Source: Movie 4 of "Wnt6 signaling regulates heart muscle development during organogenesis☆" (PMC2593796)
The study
The authors ask whether the secreted signal Wnt6 has a role in heart development in Xenopus embryos. They block its translation with antisense morpholinos (Wnt6 MO2 or MO3), or overexpress it at chosen stages, and examine heart morphology, heartbeat and heart marker genes.

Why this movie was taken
It is the control for a set of movies of the heart area in morpholino-injected embryos (Movies 5-8 show embryos injected with Wnt6 MO2 or MO3). This embryo was injected with a non-specific Control morpholino and filmed alive at stage 42. Single panel, close-up of the heart area, anterior to the right. It appears to be ordinary light microscopy in natural colour; no fluorescent marker is mentioned. The injected dose for this particular embryo is not stated. There is no printed clock or scale bar, and the frame interval, playback speed and duration are not given (180 frames, about 163 distinct).

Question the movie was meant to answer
What do the morphology and any movement of the heart area look like in a control-injected embryo at this stage?

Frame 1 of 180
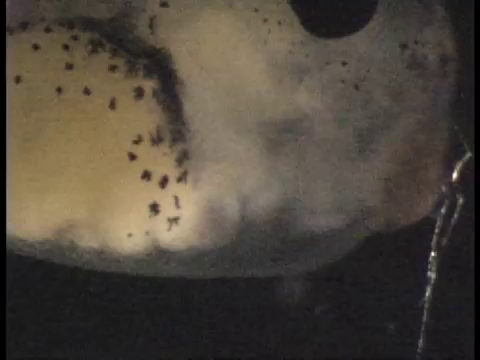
This is the heart region of a living stage 42 Xenopus tadpole, at the age when the heart should already be working. In normal development, paired mesodermal fields fuse at the ventral midline into a tube, which starts beating around the mid-thirties stages and loops. By about this stage it has an atrium, a ventricle and an outflow tract, with trabeculae and valves beginning to form; division of the atrium comes slightly later, at stages 44-45 (PMC5715680). Pacemaker cells in the inflow region trigger calcium-driven contraction of the cardiomyocytes, spreading from atrium to ventricle and pushing blood toward the gill arches.

The study asks whether Wnt6 has a role in building this organ. The control morpholino should leave Wnt6 translation intact, so this embryo gives the baseline for the knockdowns.

The embryo looks well patterned: the eye and cement gland mark the head, with a strand probably of cement-gland mucus, while melanophores dot the skin over the yolk-rich gut. Just in front of the gut, on the ventral side, a rounded, translucent mass with a faint blood tint lies where the heart belongs. It is probably ventricle with neighbouring chambers, seen through thin skin, but its chamber boundaries are not resolved. One frame cannot show whether it is beating; repeated filling and emptying in later frames would.

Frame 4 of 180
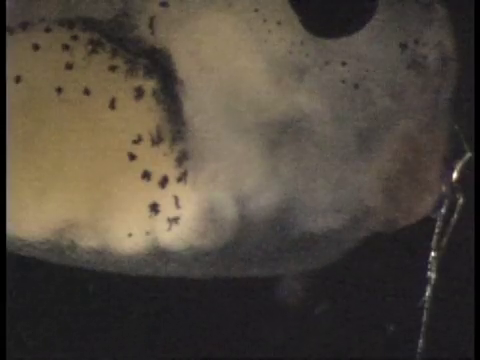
The heart region is moving on its own, most simply explained by a heart starting a beat. The rounded mass against the front of the gut is darkest at frame 2, then begins to lighten, by about a fifth of its later range at frame 4. Its front rim becomes paler and just starts to draw back, while the tissue immediately ahead darkens slightly. The melanophores and body outline hold still, so the whole embryo has not shifted.

A fading dark centre with a paler rim would fit blood leaving a chamber as cardiomyocytes shorten and the wall thickens, scattering more light. The change builds over successive frames, as a contraction phase would. That is still an inference: the shift is small, and pharyngeal movement could also reposition this tissue.

Contraction and filling cannot yet be told apart with confidence, and my tentative "ventricle" label remains unproven. A return of the tint, then repetition, would establish a heartbeat.

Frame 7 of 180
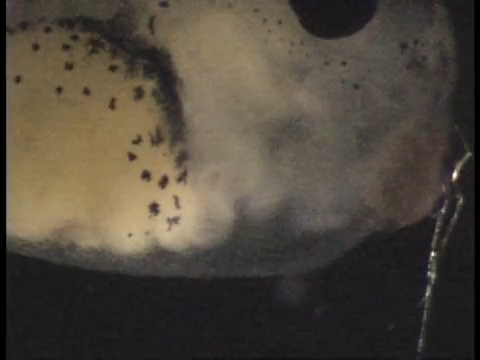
The rounded chamber appears to go on emptying while blood gathers just dorsal to it, the alternation expected of a ventricle and atrium. Its front rim draws back slightly toward the gut, mostly early in the interval, and its greyish-pink centre pales. A dark notch opens between the chamber and the tissue ahead. Over the same frames a faint reddish patch emerges above the chamber, beside the gut's pigmented border, and is clearest at the end. The skin melanophores stay put, so the movement is internal.

Rim retreat together with paling favours contraction over filling, and so strengthens the ventricle label. The dorsal patch is probably the atrial region refilling: in the amphibian heart the atria lie dorsal to the ventricle and fill from the sinus venosus as it contracts. The tint change is faint, and a deeper vessel shifting into view could look similar. The chamber has not refilled yet, so a full beat is still unproven.

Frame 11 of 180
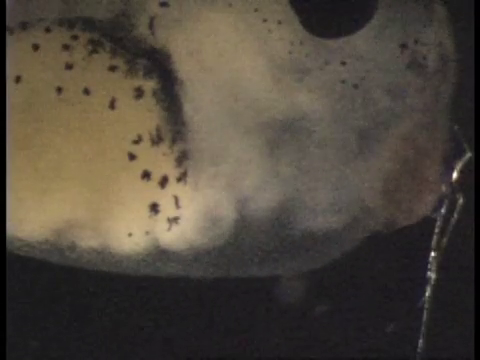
The ventricle passes from emptying to early refilling, while the atrium still looks full. The chamber is palest at frame 9; by frame 11 its centre has started to turn greyish again inside a paler rim, recovering roughly a third of its lost darkness. The reddish patch dorsal to it persists at first and then fades, but the surrounding dorsal tissue stays dim and its curved edge remains visible. The melanophores keep their places, so this is not the embryo shifting.

A ventricle that begins to darken as its cardiomyocytes relax fits blood entering from the atrium through the atrioventricular canal. Atrial contraction may be starting, as the fading patch hints, but the dim dorsal region has not yet cleared, so I cannot say that it has. The darker centre probably marks blood in the lumen, and the paler rim the muscular wall. The front rim has moved forward only slightly, so filling has just begun.

This exchange strengthens the atrium and ventricle labels and makes simple pharyngeal displacement less likely. The valve region and blood cells are not resolved, and a second emptying is still needed to show a repeating beat.

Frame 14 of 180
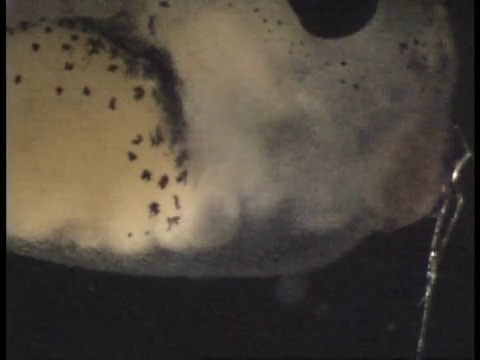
The ventricle is now clearly filling as the dorsal chamber gives up its darkness: its relaxed wall is being stretched outward as blood enters. The front rim, which had drawn back toward the gut earlier, moves forward again nearly to its first position. The greyish-pink centre spreads and darkens, especially along the side nearest the gut, while a thin pale rim persists. The skin melanophores hold their positions, so the chamber itself is enlarging.

Over the same frames the dim dorsal region lightens and its dark spot disappears. This is what atrial emptying into a relaxed ventricle should do, although flow through the canal is not visible. As cardiomyocytes pump calcium back into their stores, crossbridges release and the thin wall yields, letting more blood show through.

Outward movement with deepening tint reverses the earlier retreat and paling, so emptying and refilling are now both seen. A second contraction is still needed to establish rhythm.

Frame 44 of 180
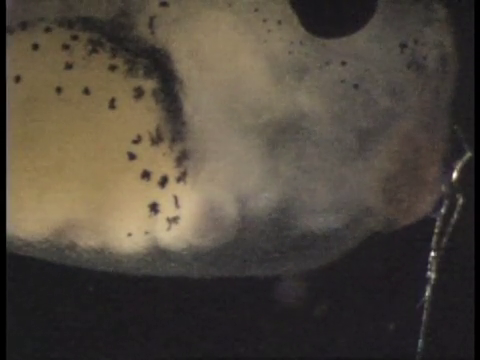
The heart repeats its beat: the ventricle empties and refills twice more, which supplies the second contraction I was waiting for. It is full near frames 15, 29 and 42-43, and palest near 22 and 35-36. Over the latest cycle, its pinkish centre blanches within a few frames as the front rim pulls back. It stays pale briefly, then darkens first in its ventral part and later dorsally, and the rim moves forward. The body wall melanophores hold still. The cycle spans 13-14 frames, but without a known frame interval this gives no heart rate.

A curved edge just dorsal to the ventricle is sharpest while the ventricle is pale and softens as it fills. This is probably the atrial wall, distended during ventricular contraction and relaxing inward as it empties, so the alternation looks coordinated. That fits a wave of excitation delayed at the atrioventricular canal, though conduction is not visible.

The chamber's position and overall size are unchanged. This control heart therefore has working contraction, relaxation and filling, the baseline for the knockdowns.

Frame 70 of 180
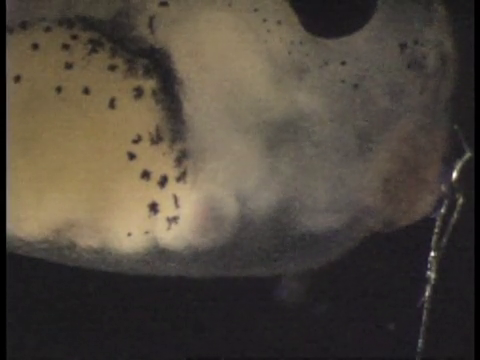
The heart keeps a steady rhythm, and the atrium-to-ventricle exchange recurs in the same order. The ventricle is in a similarly filled state at frames 44, 57 and 70, so the cycle still spans about 13 frames, as expected if one dominant pacemaker is driving the chambers.

Within the latest beat, the ventricle blanches over about four frames. Blood tint then appears dorsal to it beside the gut, clearest while the ventricle is pale, and fades as the ventricular centre darkens again. This recurrence strengthens the atrial label and makes a chance view of a deeper vessel less likely, although flow between the chambers remains unresolved.

At the end, a reddish streak lies inside the ventricle on its gut-facing side. It is probably blood collecting in the lumen, perhaps near the inlet, but the canal itself is not visible.

The filled ventricle keeps its size and place, with no visible swelling around it, so this control heart shows sustained, coordinated pumping without obvious distension.

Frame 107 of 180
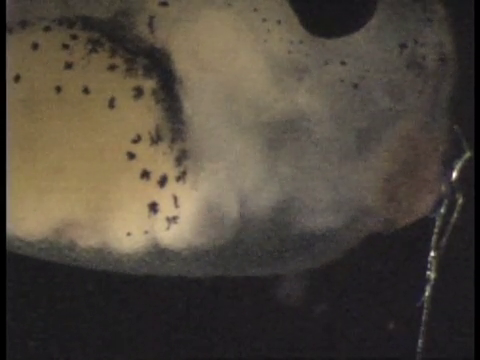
The control heart keeps the same beat, with no sign of slowing or failing. The ventricle is full near frames 82 and 96 and passes through matching states at 94 and 107, so a cycle still takes about 13 frames. The reddish streak on its gut-facing side is not evident at the filled state near 82 but returns at frames 96-97. It may be blood at the end of filling, although it does not show in every beat.

As the ventricle contracts, the streak fades and the chamber blanches, palest around frames 101-103. The notch just ahead darkens at the same time, as it would when the wall draws back and uncovers a shadowed gap. Its faint purplish cast does not follow the beat reliably, so it is no evidence of blood entering the outflow tract.

Tint returns to the ventricular centre by frames 104-105 while the curved, probably atrial, edge is still visible dorsally. The dorsal chamber is already starting to lighten then, so filling by ventricular relaxation and by atrial contraction cannot be separated. Valves and flow remain unresolved.

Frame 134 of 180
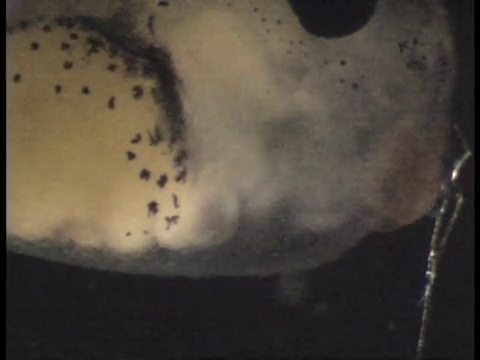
The control heart goes on beating as before. The ventricle is full near frames 109, 122 and 135, so each beat still takes about 13 frames. Such regularity fits a stable pacemaker with conduction that does not drop beats, though no electrical activity is visible. A reddish streak shows inside the gut-facing side of the filled ventricle at frames 120-123, probably blood in the lumen. It is not equally visible in every beat, so the tint and movement of the whole chamber are the better timekeepers.

In the latest beat, the ventricle holds most of its blood until about frame 124, then blanches and is palest near frame 129 as its cardiomyocytes shorten. The probable atrial edge is then clearest dorsally. Tint returns to the ventricular centre at frames 131-132 as the dorsal region begins to lighten, and the edge softens by frame 134. The two changes run together at this frame rate, as expected when blood passes from one chamber to the next. They do not show whether relaxation or atrial contraction starts the filling.

The ventricle keeps its filled size and still clears most of its tint each beat, so there is no sign of progressive blood retention or swelling.

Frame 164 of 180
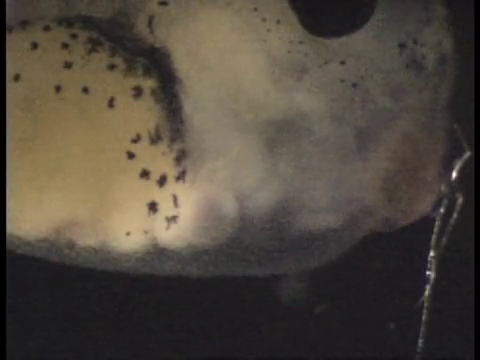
The control heart is still pumping at the same pace and filling to a similar size, so it shows no sign of fatigue or retained blood. The ventricle is full near frames 135, 149 and 161-163, and a reddish tint lies inside it at the last of these, about three 13-frame beats after frame 123.

In the latest complete emptying, the front rim retreats and the chamber blanches between frames 151 and 154, and it is palest at about 155. The notch ahead looks faintly purplish in some of these frames. That tint is no stronger than the colour fluctuation elsewhere in the tissue and is not tied to one phase of the beat, so ejection into the outflow tract is expected but not shown.

The faint dorsal patch and probable atrial edge again show best while the ventricle is pale. From about frame 158 the ventricular centre darkens while the dorsal region lightens and its edge softens. This simultaneous exchange again supports atrium emptying into ventricle, without showing whether relaxation or atrial contraction leads.

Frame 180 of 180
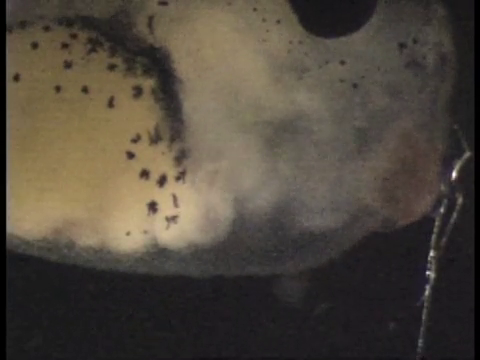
The control heart completes one more beat and is contracting again as the movie ends, so pumping is sustained throughout the recording. The ventricle is still nearly full at frame 164, mostly blanched by 167, palest at 168-169, refilled by 174-176 and pale again at 180. The matching pale states at 167 and 180 keep the cycle near 13 frames.

The blood tint leaves and returns at similar speeds, each taking about five frames. The front wall is less symmetrical: it snaps back within about three frames (164-166) and takes about five to come forward again (169-174). This fits active, nearly synchronous shortening of the ventricular cardiomyocytes, followed by a more gradual outward stretch as calcium is cleared and blood enters. The reddish dorsal patch is strongest at frames 168-169, when the ventricle is palest, as expected if the atrium is holding the next stroke's blood. The outflow tract is not resolved.

The baseline is a regularly beating heart with alternating chambers and no obvious swelling. This movie alone cannot say what Wnt6 does; that needs the knockdowns.

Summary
The heart works as two pumps in series. The probable atrium, dorsal and beside the gut, collects blood and passes it to the ventricle, the rounded chamber against the front of the gut, which contracts and ejects it. Ventricular blanching with retreat of the front rim marks emptying (frames 2-9). Returning tint and forward movement of the rim mark refilling (frames 9-15).

This cycle repeats every 13-14 frames to the end: there are 14 evenly spaced filled states, and the dorsal chamber is darkest when the ventricle is palest in all 13 beats between them. That fits a single dominant pacemaker with a delay between atrium and ventricle, although no electrical activity is visible. The tint empties and refills at similar speeds, about four to five frames each, while the front wall retreats somewhat faster than it returns. The filled and emptied states barely change from first beat to last, and the skin melanophores hardly drift. Without a frame interval, heart rate is unknown. About every sixth frame repeats the one before, as when 25 frames per second video is shown at 30; if that is so and playback is real time, the heart makes roughly 2.2 beats per second.

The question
The movie answers this clearly for movement and partly for morphology. This control-injected embryo has a compact, rounded, translucent ventricle in front of the gut that beats rhythmically, alternates with a dorsal chamber, and shows no obvious swelling around it; in other work, tadpoles with impaired hearts develop oedema beyond stage 41 (PMC4990356). Frames 44 and 134 show it filled or nearly so; frames 7, 167 and 180 show it contracted. Atrial division, looping, valves, wall thickness and the outflow tract are not resolved, so chamber names rest on position and timing. This is one embryo of unstated dose. The study's uninjected control (Movie 9) also beats regularly but about every 17 file frames, so beat interval alone would be a weak comparison. This movie provides the baseline for the Wnt6 knockdowns but cannot show what Wnt6 does.

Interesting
First, the ventricle changes unevenly along its length. Its dorsal part pales about one frame before its ventral part, and fills about one frame after it, in the average of 13 beats. Earlier dorsal paling would suit contraction spreading from the base near the atrium, as optical mapping shows for ventricles of adult ectotherms (PMC3439475). The atrioventricular boundary may instead simply shift during each beat. The pattern is clear, the cause uncertain. High-speed imaging of labelled myocardium and blood cells would separate these.

Second, the dorsal chamber lightens almost exactly as the ventricle darkens, within a fraction of a frame. This supports direct transfer, but does not show whether filling starts with ventricular relaxation or with atrial contraction. Calcium imaging of both chambers, or slowing atrioventricular conduction, would test it.

Third, the front wall snaps back faster than it comes forward, although the tint changes symmetrically. Active shortening followed by slower filling would explain this. Confidence is moderate, because the movement spans only a few frames. Blood entering the outflow tract is not visible: the faint purplish tint ahead of the ventricle does not follow the beat. Tracking fluorescent erythrocytes would show ejection directly.

